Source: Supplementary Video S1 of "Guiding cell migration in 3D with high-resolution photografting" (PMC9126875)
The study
The authors use a focused femtosecond laser (multi-photon photografting) to bind a small molecule, DSSA, to chosen regions of an already crosslinked gelatin-based hydrogel (gel-MA) containing living cells, and examine how the cells respond.

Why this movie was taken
It follows human adipose-derived stem cells (hASCs) in spheroids embedded in the gel near a grafted pattern. Green is GFP in the hASCs; blue is fluorescence of the grafted DSSA. The spheroids in these experiments are 1:1 co-cultures with RFP-labelled human umbilical vein endothelial cells, but no red signal is evident in the frames checked. A star with eight directions surrounds a central spheroid; each direction was written at a different laser power (125 to 300 mW, 25 mW steps), and a small cuboid marks the lowest-power one. Other spheroids lie at random positions. Single-panel confocal view; 27 images over 61 h, about 2.3 h apart if evenly spaced. No clock or scale bar is visible in the frames checked.

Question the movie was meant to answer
Where do the green cells go over time, in grafted and ungrafted gel, and does this differ between the directions of the star?

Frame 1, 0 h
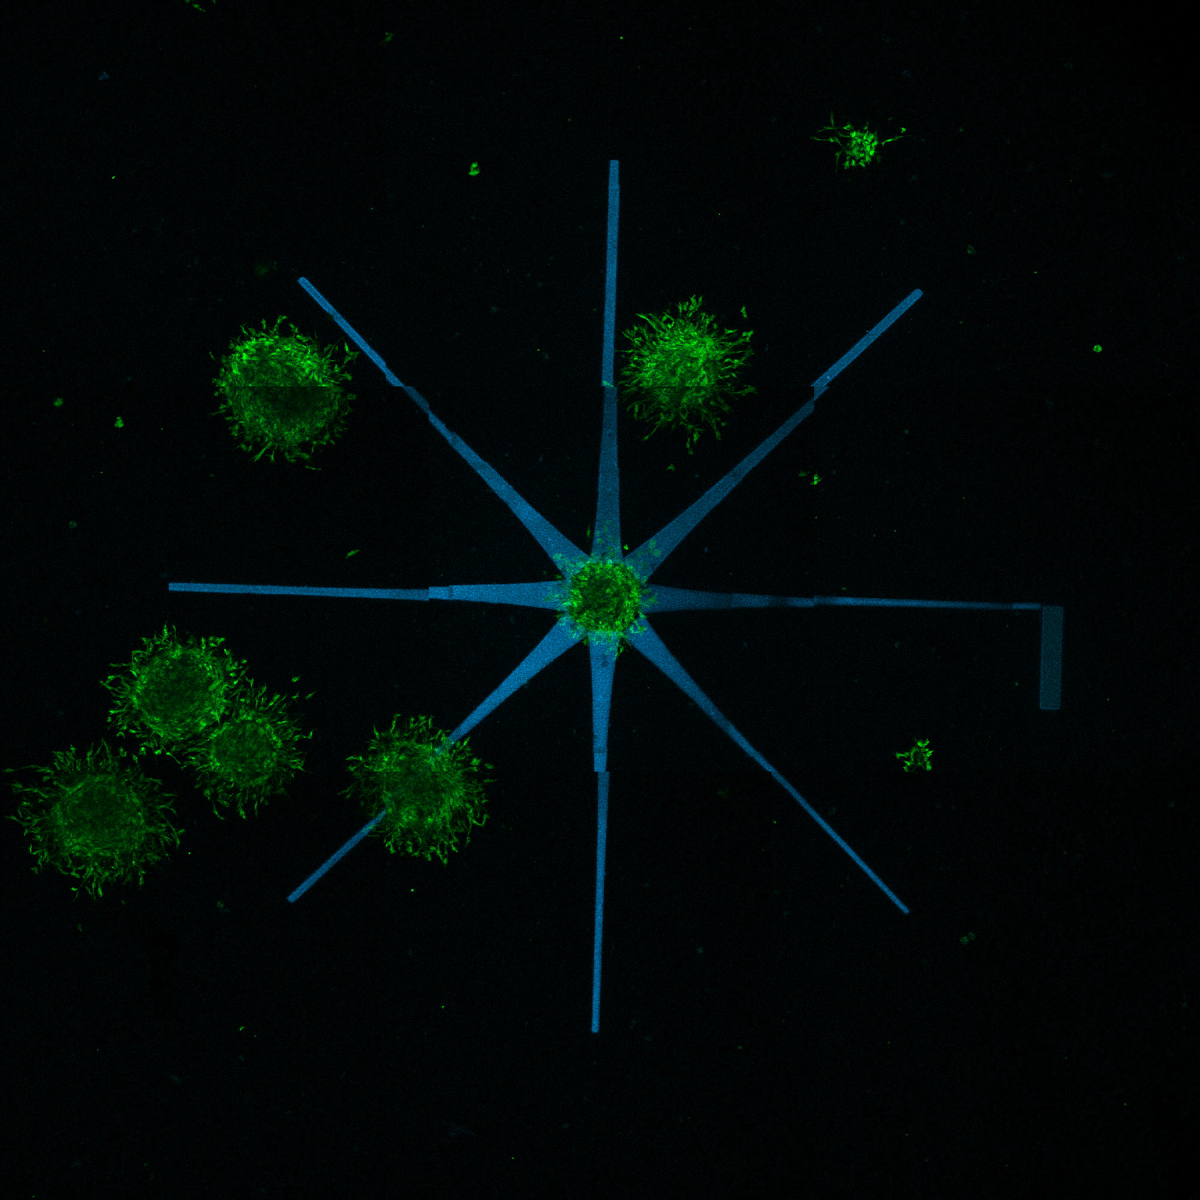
Human adipose-derived stem cells are mesenchymal cells that, in other gelatin gels, leave a spheroid by gripping gelatin's adhesion sites through integrins, pulling with actomyosin and cutting a path with matrix metalloproteinases. Gel-MA offers both adhesion and cleavage sites, but its crosslinked mesh resists passage. Here DSSA has been bound into that mesh along eight arms meeting at one spheroid, each written at a different laser power. The experiment asks whether grafted gel invites, guides or blocks these cells, and whether the dose matters. The endothelial partners give no visible signal, so only the GFP-labelled stem cells can be followed.

Invasion is already under way at 0 h: the large spheroids in mostly ungrafted gel carry a fringe of elongated, radially pointing cells on all sides, so the unmodified gel is permissive and shows no obvious preferred direction. The central spheroid is smaller and more compact, with only short outgrowth; a few rounded, faint cells overlap the bases of several arms, but none extends along them. Its smaller size, the laser exposure or the grafted gel could each explain this. One neighbouring spheroid lies across an arm and another sits beside one, giving further contacts with grafted gel to watch.

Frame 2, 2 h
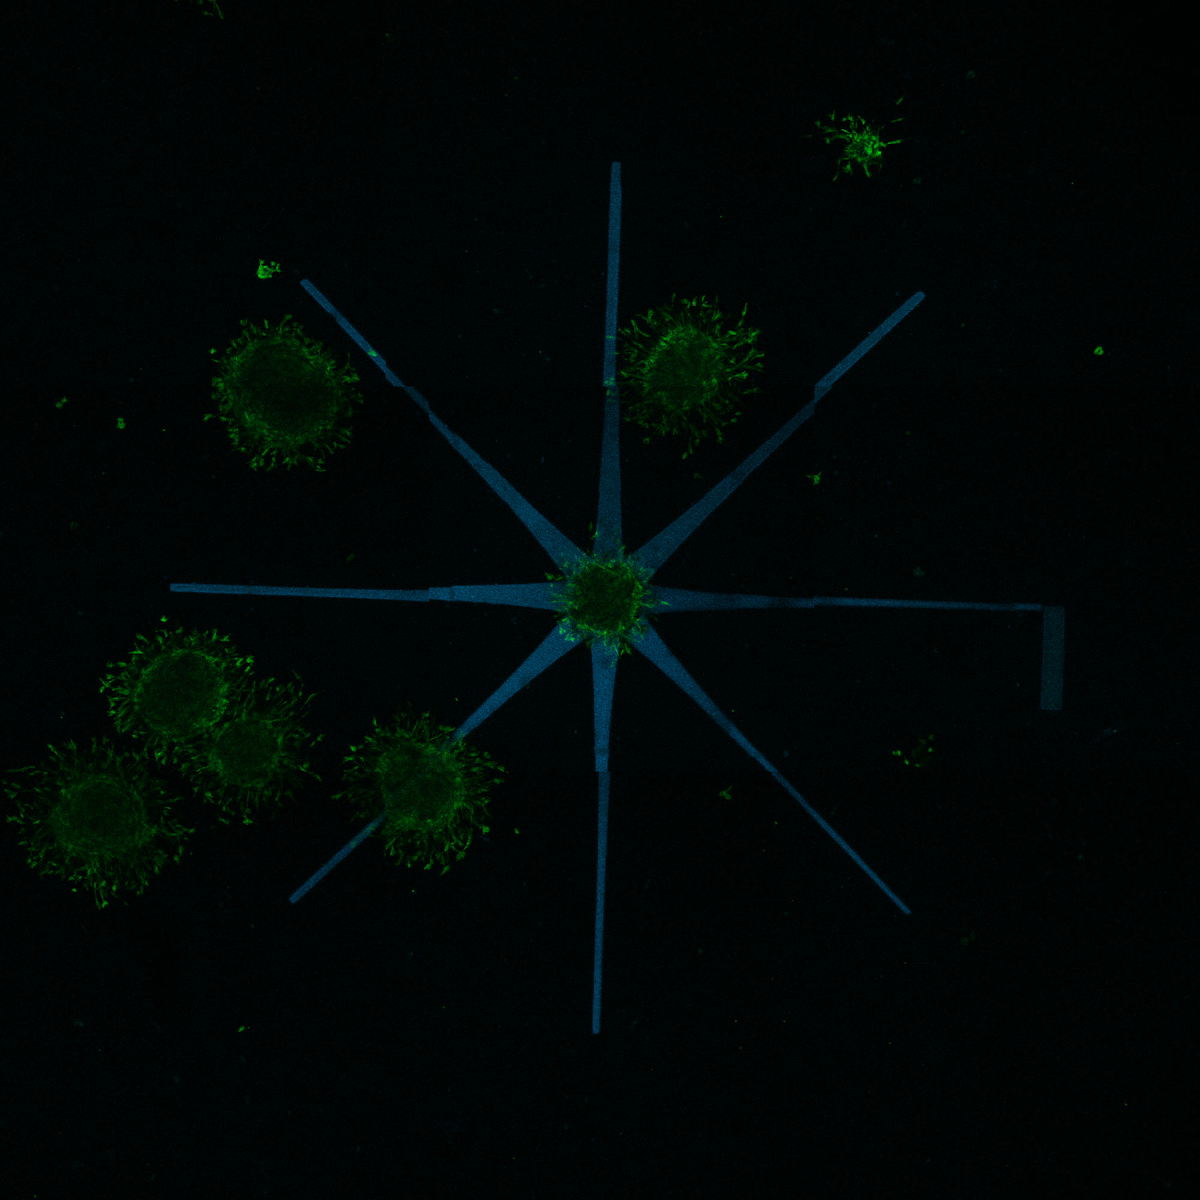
The stem cells keep advancing into the gel, and the central spheroid now joins in. Its rim has gone from a mostly smooth edge to short, spindle-shaped cells pointing outward, both over the arm bases and in the gaps between them, with one elongated cell lying along the base of the lowest-power arm. This suggests that the cells are polarising and gripping the gel, and that grafting does not stop the first step. The large spheroids' fringes reach only slightly farther out, on all sides, as expected if each cell must cut or squeeze through the mesh.

GFP-positive cells also overlap two arms beside neighbouring spheroids, but whether they will turn along the grafted gel or cross it is unclear. The rounded cells noted over the arm bases are no longer distinct, so they may have lain at another depth. GFP and DSSA both drop to about 60% at once, in every arm, while small clusters come into view or vanish; an imaging change together with a shifted focal plane explains this better than lost expression or lost graft.

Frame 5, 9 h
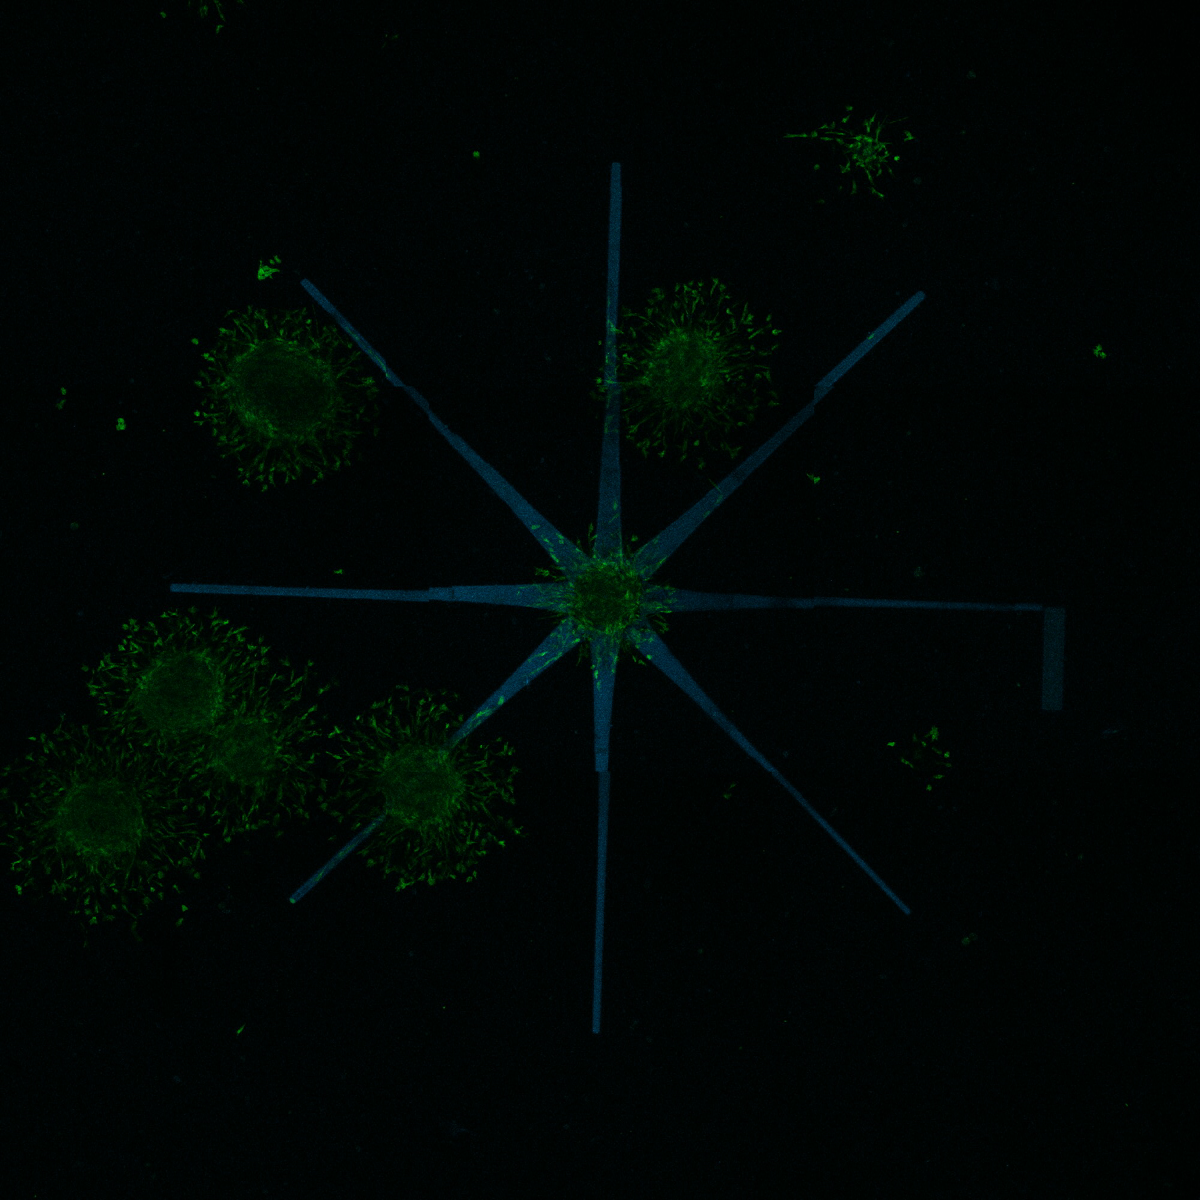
The stem cells now respond to the grafted gel itself: those on the arms elongate along the arm's axis and move farther than their neighbours. From the central spheroid, spindle-shaped cells advance step by step into several arms, especially the one leading to the spheroid that lies across it, while cells in the gaps stay close to the rim. That neighbouring spheroid sends cells along the same arm in both directions: a file toward the centre, and another outward that already lines the whole outer segment, with one rounded cell stopped at its tip, well beyond the otherwise even fringe. This favours guidance by grafted gel over a property peculiar to the central spheroid.

DSSA grafting may loosen or swell the mesh locally, or change how proteins and integrins bind it; the images cannot separate these. Outgrowth along the lowest-power arm remains short, but a dose trend is not yet clear.

In ungrafted gel the fringes widen steadily on all sides, so invasion there continues without a preferred direction. Contact from the side can redirect a cell: on the arm beside the upper-left spheroid, the cell that lay on the graft at 2 h has lengthened along it and is moving toward the centre. Beside the upper spheroid some cells still cross their arm instead, so contact does not always redirect a cell.

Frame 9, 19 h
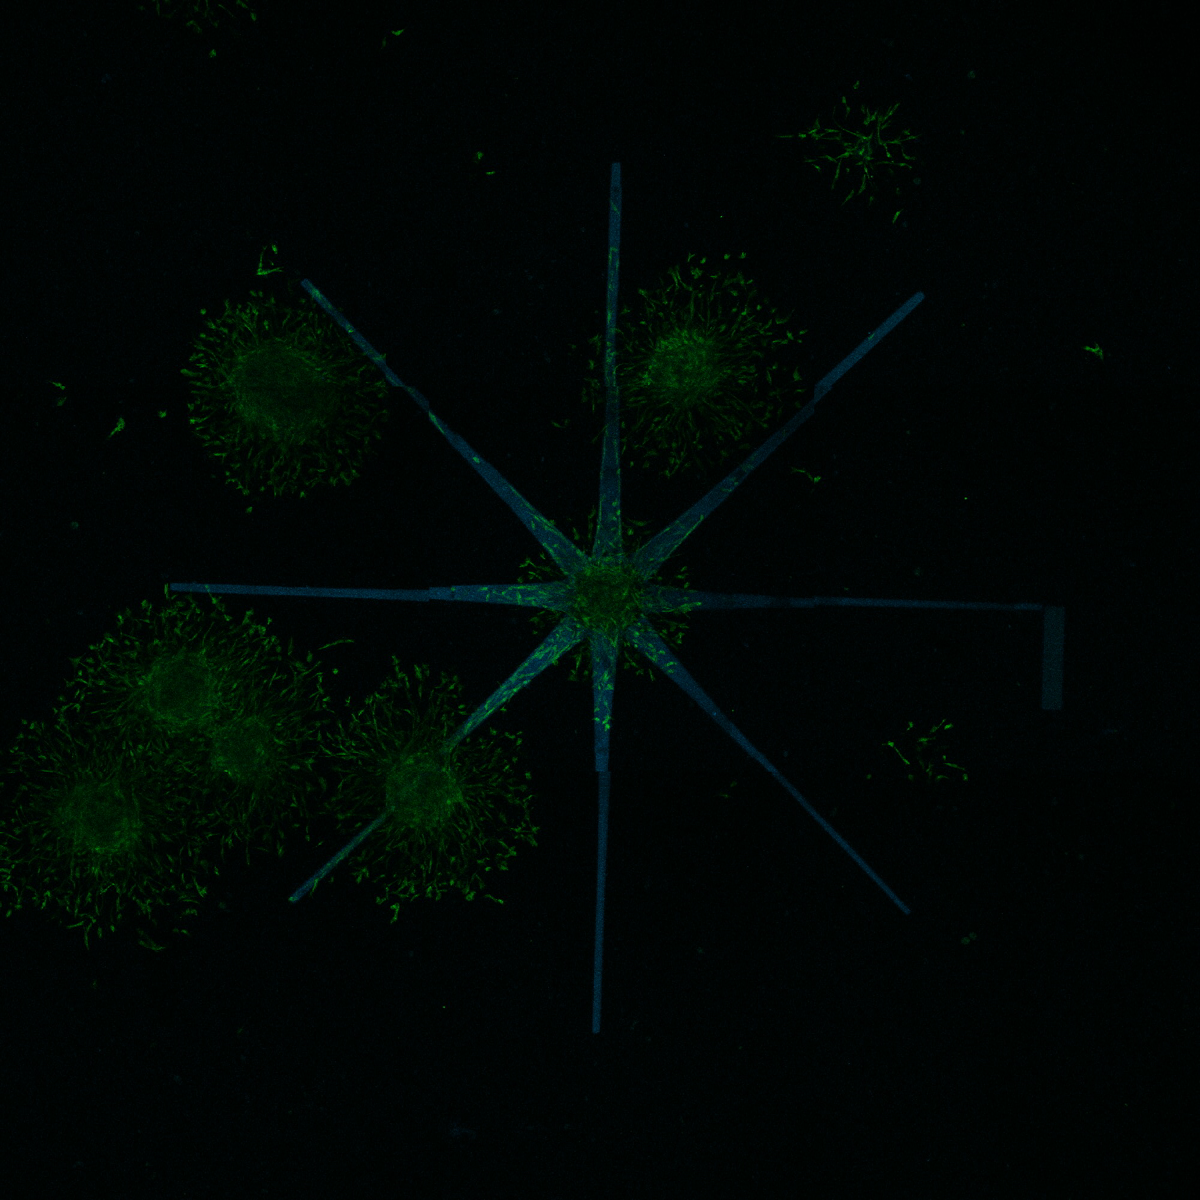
The stem cells now treat most arms as tracks, elongating along them and advancing well beyond their neighbours in unmodified gel. From the central spheroid, the arm leading to the spheroid lying across it has filled into a nearly continuous stream, the files from its two ends having met at about 12 to 14 h, and successive cells populate the other arms, while those in the gaps form only a short fringe. Such sharp confinement argues for a local change in the gel, probably easier passage or better grip, rather than a diffusing attractant. Leading cells may also open paths for followers.

Cells lying on the arms beside two neighbouring spheroids now spread both toward and away from the centre, so grafted gel can capture cells without pointing them one way. The first cell captured beside the upper-left spheroid has travelled inward by nearly a quarter of the arm's length since 2 h, far more than any ungrafted fringe has gained.

The lowest-power arm remains sparsely occupied, but the arms on either side of it hold hardly more cells from the central spheroid. No dose threshold can be read yet, and neighbouring spheroids feeding some arms complicate any ranking. Elsewhere, fringes widen slowly and radially.

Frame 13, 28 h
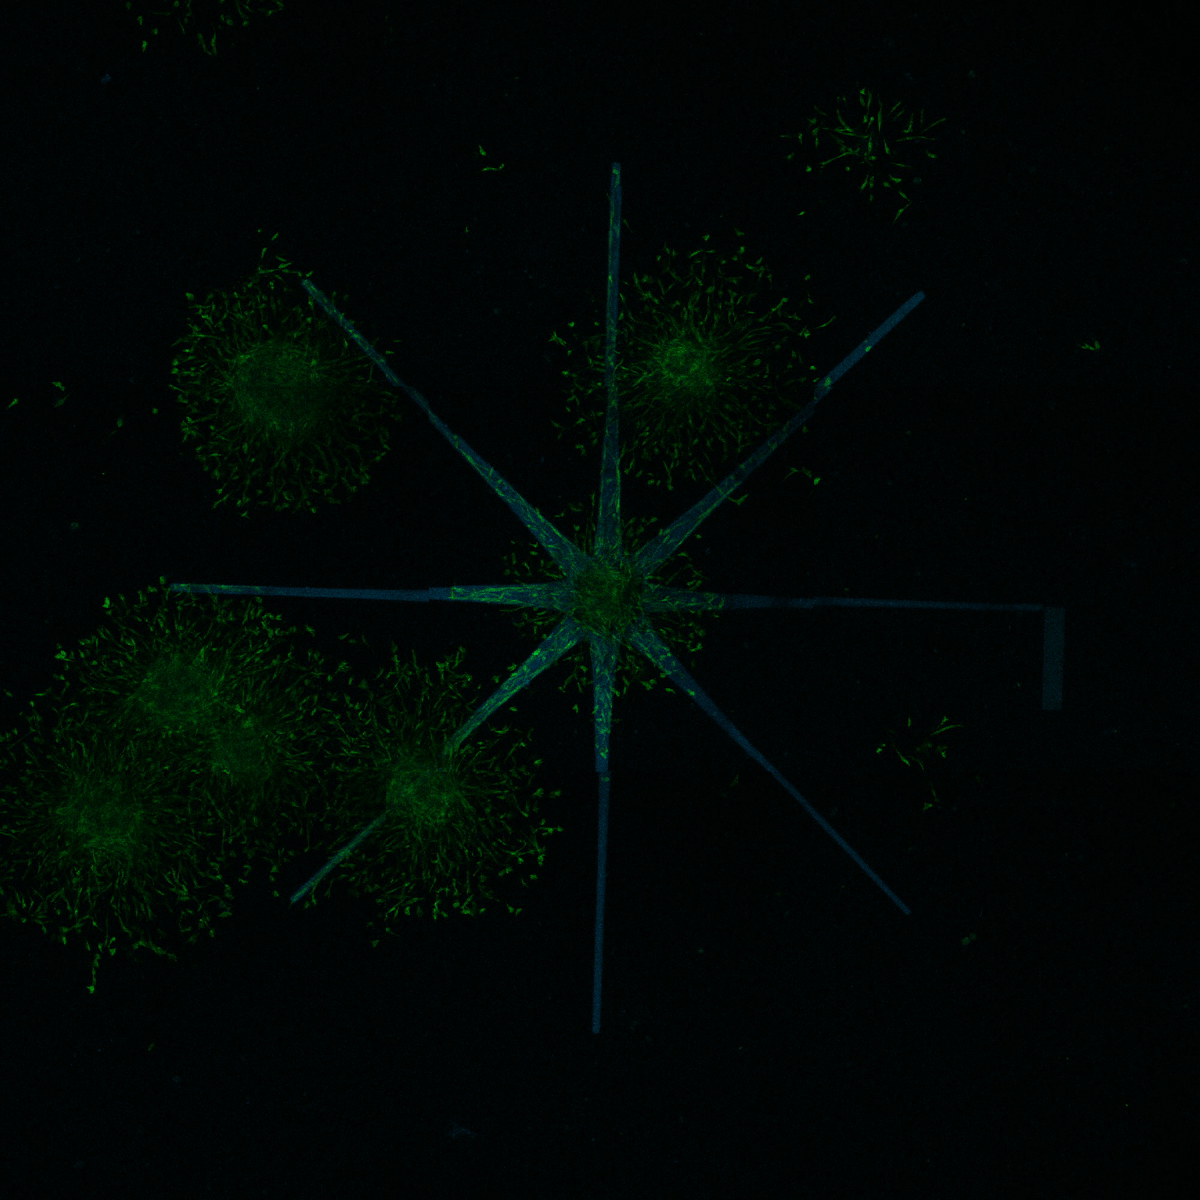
The stem cells are filling the arms faster than they invade ungrafted gel, and confinement to the grafted volume persists. On several arms around the central spheroid, elongated cells now form dense, axis-aligned streams, while cells in the gaps have gained only a short distance. On the arm grazed by the large spheroid group, this stream has been held since about 19 to 21 h at a thin transverse line of weak DSSA signal. Cells there have turned to lie along the line, and one begins to leave the arm sideways, as expected if they lose the graft as a guide at a short break in it. Along the arm opposite the one beside the upper spheroid, the front has kept advancing, and a first cell is already past the visible step in the arm. Cells outside this arm show the same offset at that level, so the step is at least partly a join between image tiles rather than a barrier.

At the outer end of the arm crossed by a spheroid, cells reached the tip by 9 h, yet only a short process extends beyond it, as expected if easy passage ends with the graft. Neighbouring spheroids populate the outer parts of other arms, and on the upper arm one has now reached the tip. The lowest-power arm remains occupied mainly in its inner part; the next arm, which has no spheroid on it, also fills modestly. This is consistent with a dose effect, though the powers are not labelled.

In unmodified gel, radial invasion continues slowly, and neighbouring fringes now intermingle.

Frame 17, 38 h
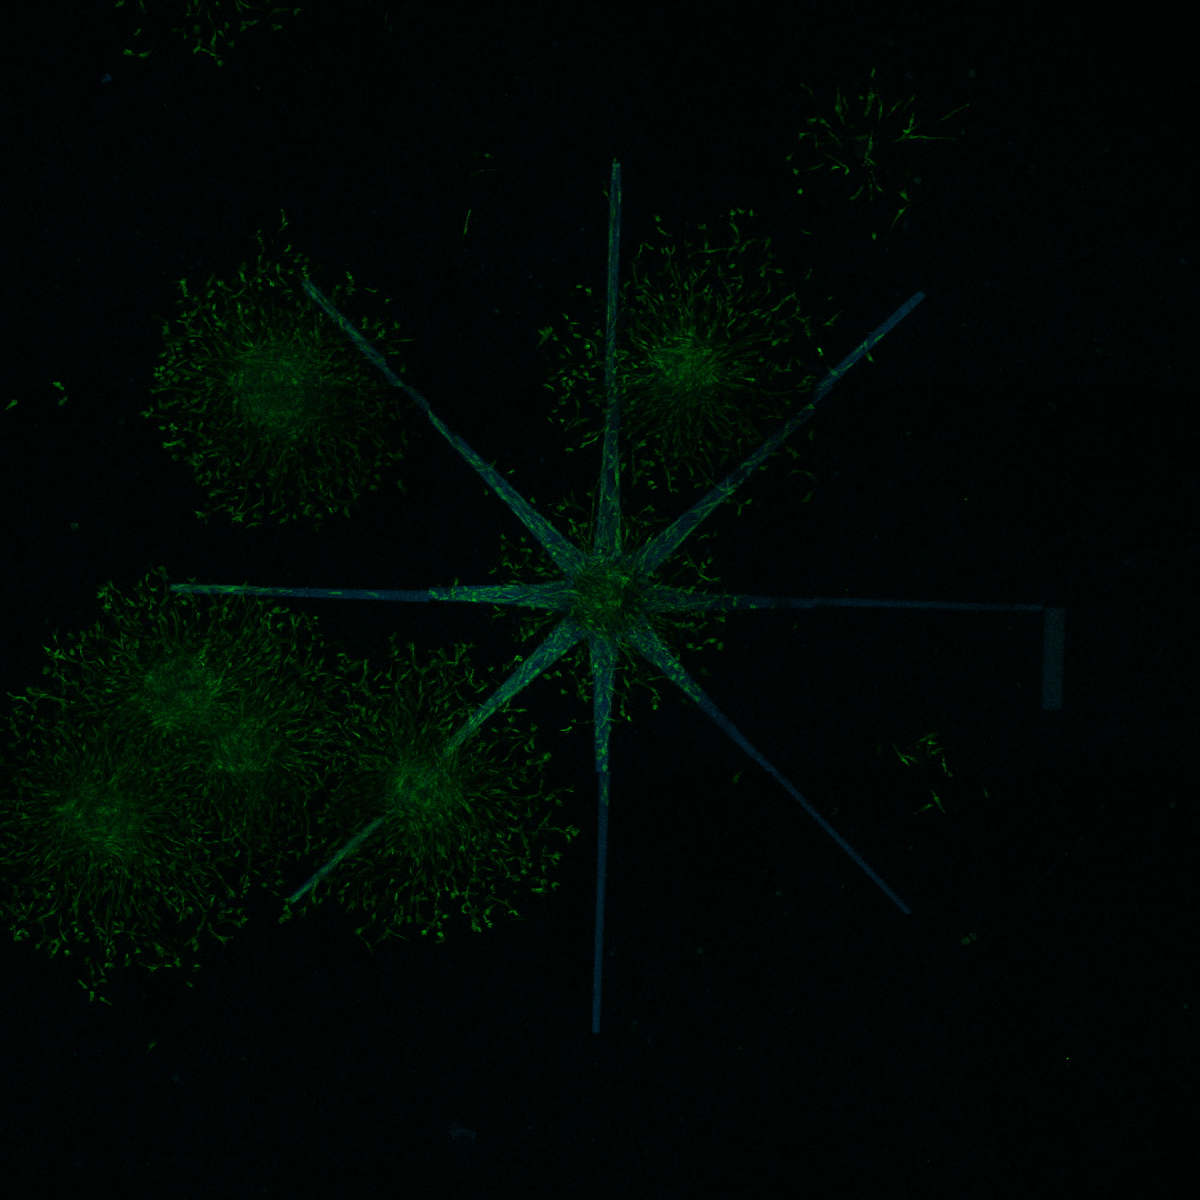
The stem cells keep filling the grafted arms from both ends. On the arm grazed by the large spheroid group, cells that entered near its outer tip run inward in single file along the narrow segment, covering about a quarter of the arm's length in these 10 h. The central stream on the same arm has crossed the weak line at about 30 h and now reaches the next step, with only a short empty stretch left between the two populations. The break therefore delayed the cells without stopping them. On the arm opposite the one beside the upper spheroid, a few cells lie beyond the step and advance slowly, while most stay packed behind.

At the tip of the arm crossed by a spheroid, a cell has now left the graft and moves into unmodified gel. The end of the graft is thus a place where cells pause, not an absolute wall.

The stream on the arm next to the lowest-power one thickens, but its front gains little. Scattered cells creep outward on the lowest-power arm as well, so weak grafting does not exclude cells.

In ungrafted gel, fringes gain far less distance and stay radial. Streams thicken too, through recruitment, division or both; single divisions cannot be resolved here.

